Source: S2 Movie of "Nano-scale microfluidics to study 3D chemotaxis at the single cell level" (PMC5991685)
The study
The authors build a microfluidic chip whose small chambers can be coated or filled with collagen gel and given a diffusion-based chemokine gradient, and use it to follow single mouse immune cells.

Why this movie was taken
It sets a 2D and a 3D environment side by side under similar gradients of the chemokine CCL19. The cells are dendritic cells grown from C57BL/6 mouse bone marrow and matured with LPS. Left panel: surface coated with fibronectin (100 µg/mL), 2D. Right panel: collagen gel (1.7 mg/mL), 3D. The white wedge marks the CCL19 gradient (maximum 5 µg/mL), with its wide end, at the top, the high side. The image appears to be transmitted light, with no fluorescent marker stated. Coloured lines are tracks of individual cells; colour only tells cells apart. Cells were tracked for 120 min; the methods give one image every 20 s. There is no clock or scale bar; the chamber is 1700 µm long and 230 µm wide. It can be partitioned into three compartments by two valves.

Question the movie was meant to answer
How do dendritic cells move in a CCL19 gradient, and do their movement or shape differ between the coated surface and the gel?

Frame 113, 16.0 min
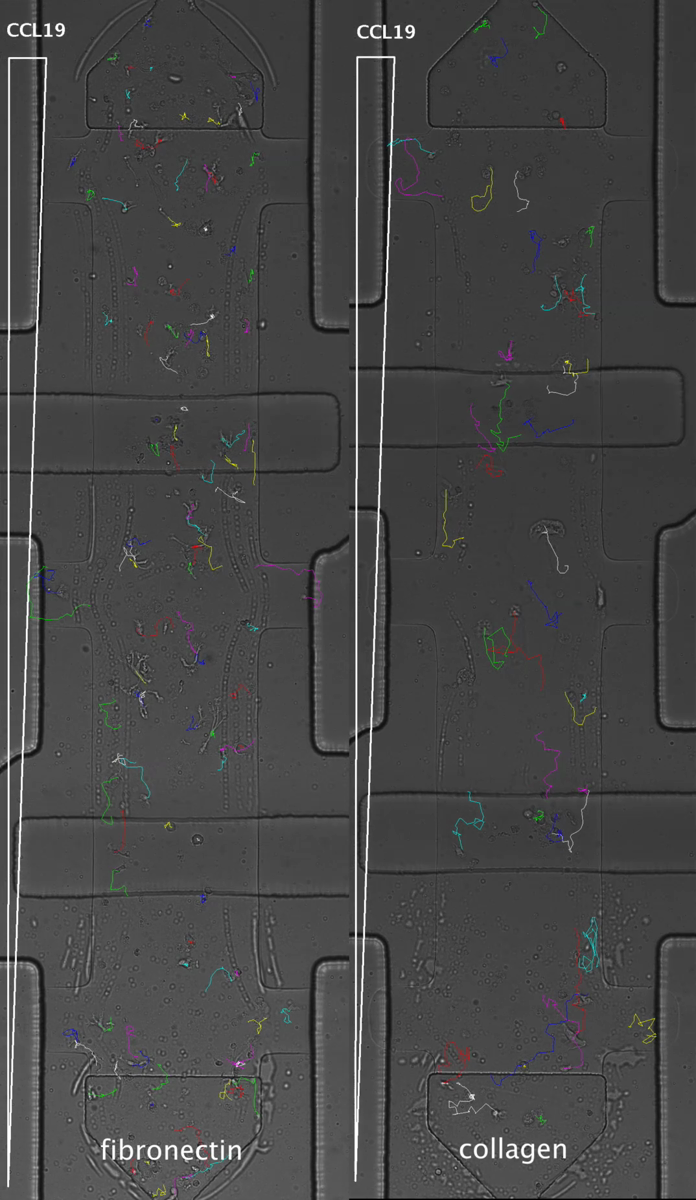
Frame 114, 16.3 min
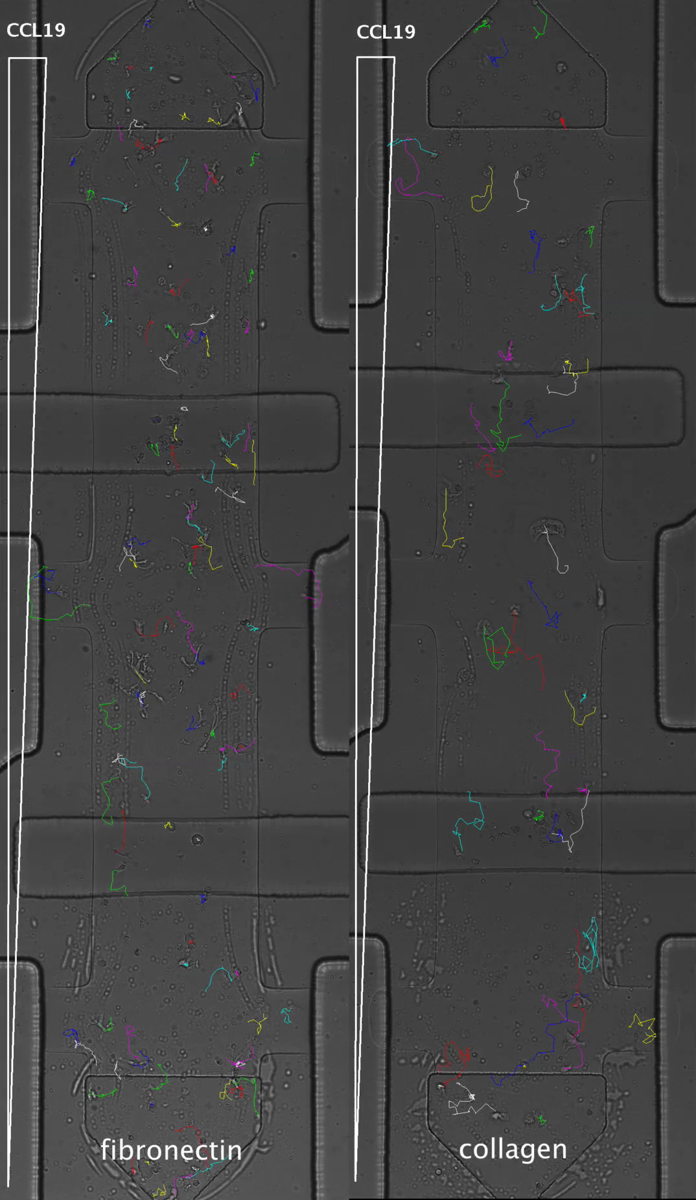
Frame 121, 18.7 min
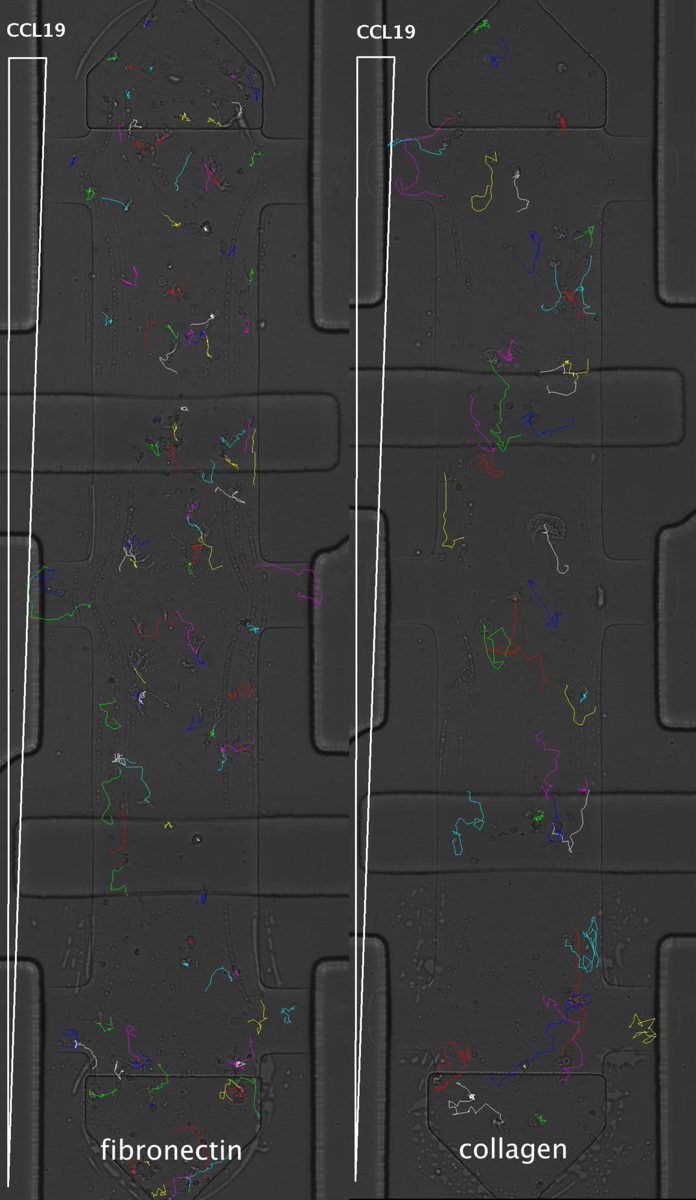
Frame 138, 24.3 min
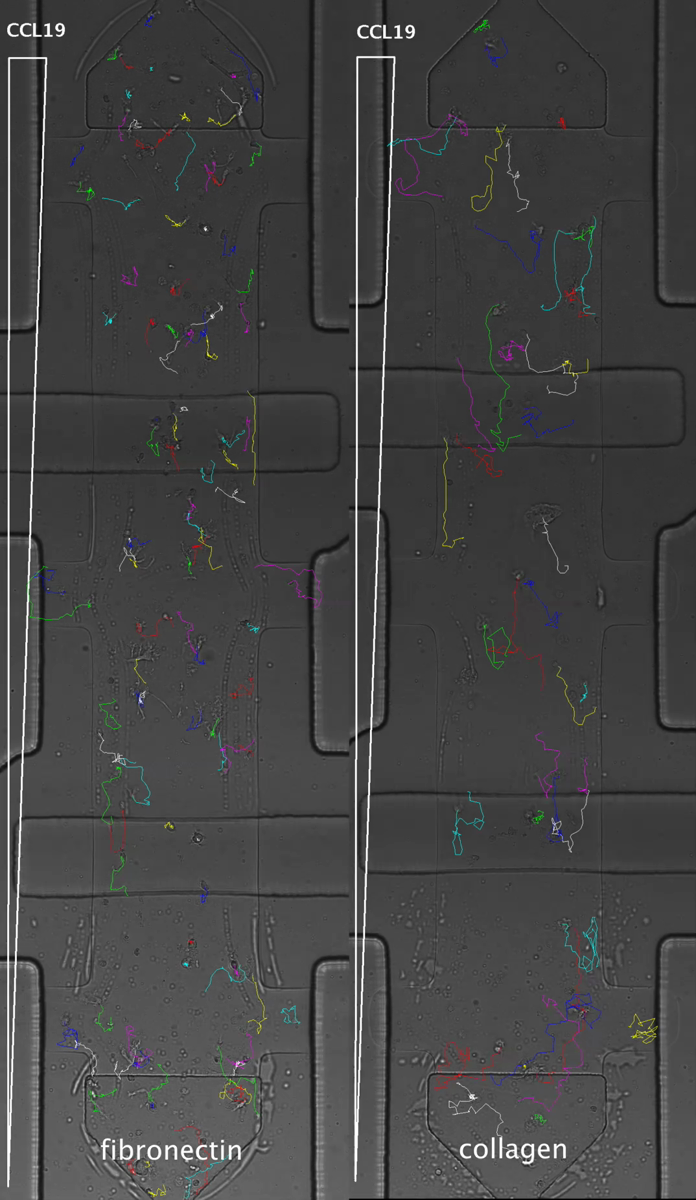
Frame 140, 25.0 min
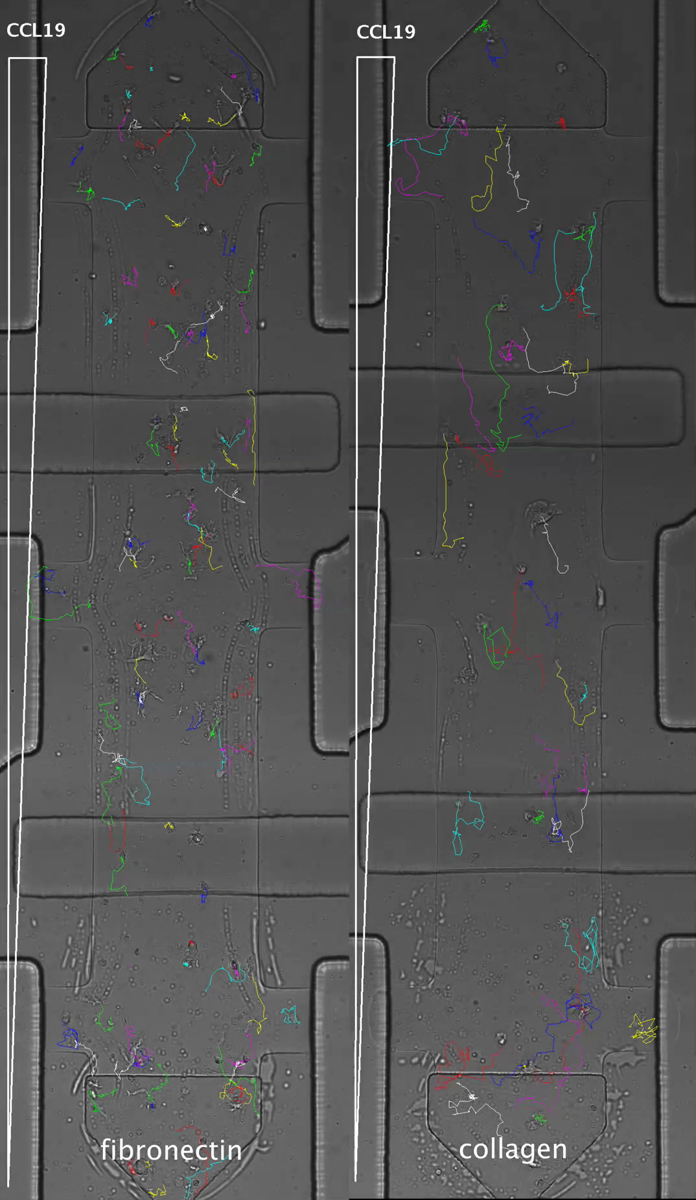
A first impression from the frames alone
Dendritic cells in both chambers acquire upward bias together after a delay, and the low end of the gel lags. Seen: movement is nearly unbiased for 16 min (net-climb score 0.14 on fibronectin, 0.17 in collagen), then biased at 16–24 min (0.64 and 0.67). The farthest collagen region follows at 24–32 min. Two different substrates switching together favours a shared cue over a surface-specific maturation step. Inference: the cells may report a CCL19 detection threshold spreading by diffusion. With an assumed diffusion coefficient near 100 µm²/s and a constant source at the high end, one percent of the source level would reach about 1260 µm at 20 min and 1700 µm at about 36 min. That is the right order of magnitude even though a steady gradient would take hours. Cells may therefore respond to an advancing edge rather than to the drawn wedge. A shared warm-up or recovery from loading could also give a common delay, but would not easily explain the lag at the low end.

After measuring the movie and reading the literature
Cells climb late; far end starts last
In both chambers of one movie the immune cells wander for roughly the first quarter hour and then climb towards the chemokine, with the cells at the far end starting several minutes after the rest, which fits a signal still spreading during filming but does not prove it.

The first reader saw dendritic cells wander for about 16 minutes and then climb towards CCL19 in both chambers, with the low end of the gel lagging. The observation holds; the advancing-edge explanation passes only in part.

I recovered the growing ends of the authors' drawn tracks; counts are track fragments. Above the low end, net climbers rise on fibronectin from 28/53 at 0-8 min to 51/64 at 16-24 min, and in collagen from 20/45 to 33/40. Net climb per path goes from about zero to about 0.5 by 32-40 min in both. In the lowest zone at 16-24 min only 15/27 and 10/22 climb; most do by 40-60 min (16/21 and 16/17). So the lag is in both chambers, although on fibronectin it weakens when the sink corner is left out. Stage movement, sideways bias and a dimming of the picture at 15-25 min do not explain it.

The test that the advancing-edge reading most needs is onset growing with distance. Over the whole chamber it does, but with the lowest zone removed the effect is gone (p=0.27 to 1.00). In collagen the middle even turns before the top. Cells within about 380 um of the source, which should feel chemokine within minutes, have a bias of only 0.15 [-0.01,0.31] at 4-16 min. What is seen is therefore a delay over most of the chamber plus a later far end.

Gradient build-up remains the best single explanation (about 0.6). The paper's own dextran plot shows the gradient spreading for 120 minutes, almost alike in medium and gel, and Methods say it takes 60 minutes to build. A common cell-side delay, or a source opened after filming began, must be added or may dominate. Neither gradient start nor chemokine was recorded in this movie, there is no chemokine-free movie, and no threshold was measured.

The source paper holds most of the explanation: Figure 1D shows the building gradient and Figure 2B the early undirected phase, uncommented. Its compartment comparison starts at 30 min; that plot, S3 Fig, could not be opened. Nearest known result: mature dendritic cells under agar set off when co-diffusing dextran reached them (PMC8033042). What is left is a two-chamber timing detail from one movie, useful mainly as a warning that time-pooled chemotaxis scores can mix an undirected early phase with a directed later one.

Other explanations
1. Common delay in all cells (recovery from loading, warm-up, slow response, or source opened after movie start), with something separate holding back the low end: about 0.3. For: no distance dependence above y 860; near-source cells also wait; early speed fall. Against: does not by itself give the low-end lag; collagen cells had already had 60 min in the gel.

2. Low-end geometry (debris, sink port, corners): about 0.15 as cause of the lag. For: looping tracks there; the fibronectin lag weakens when the corner is left out. Against: the collagen lag stays without the corner, and the same zone climbs well after 24-40 min.

3. Overload of receptors near the source (5 ug/mL) delaying near-source cells: about 0.1 as contributor. Against: they stay biased later at higher concentration.

4. Early downward push at the sink: about 0.05. Low-end bias at 4-16 min is -0.14 [-0.25,-0.02] at one step, -0.03 at the other.

5. Tracking, drift or illumination artefact: below 0.05.
Shares overlap because 1-3 can add to gradient build-up.

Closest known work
Nearest: PMC8033042 (opened): human mature DCs under agar, CCL19 added with dextran; a wave of DCs leaves at one hour, matching the dextran reaching them. Same: directed migration begins when the diffusing front arrives. Left as new: side-by-side onset on fibronectin and in collagen, and a lag confined to the far end.

PMC5991685 (source, opened): gradient build-up plotted; compartments compared only from 30 min.

PMC9395945 (passages opened): DCs in controlled CCL19 gradients on fibronectin; persistence needs spatial gradient information, not rising concentration.

PMC9234131 (passages opened): labelled CCL19 and dextran form differently shaped gradients in collagen, so dextran is an imperfect stand-in.

PMC5445147 (search opening only): theory of chemoattractant spread around a source.

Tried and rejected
Graded onset with distance: rejected as a claim, since it vanishes when the lowest zone is left out. My earlier reading that onset order is set by distance is withdrawn. Frame-by-frame pixel tracking gave 1,573 and 1,495 fragments and diluted the bias; replaced by block tip tracking. First run out of memory. Pure diffusion without lag: worse on fibronectin, not separable in collagen. Early downward bias at the low end: not robust to step. Dimming as cause: rejected on timing. White tracks left out because glints and text share their colour.

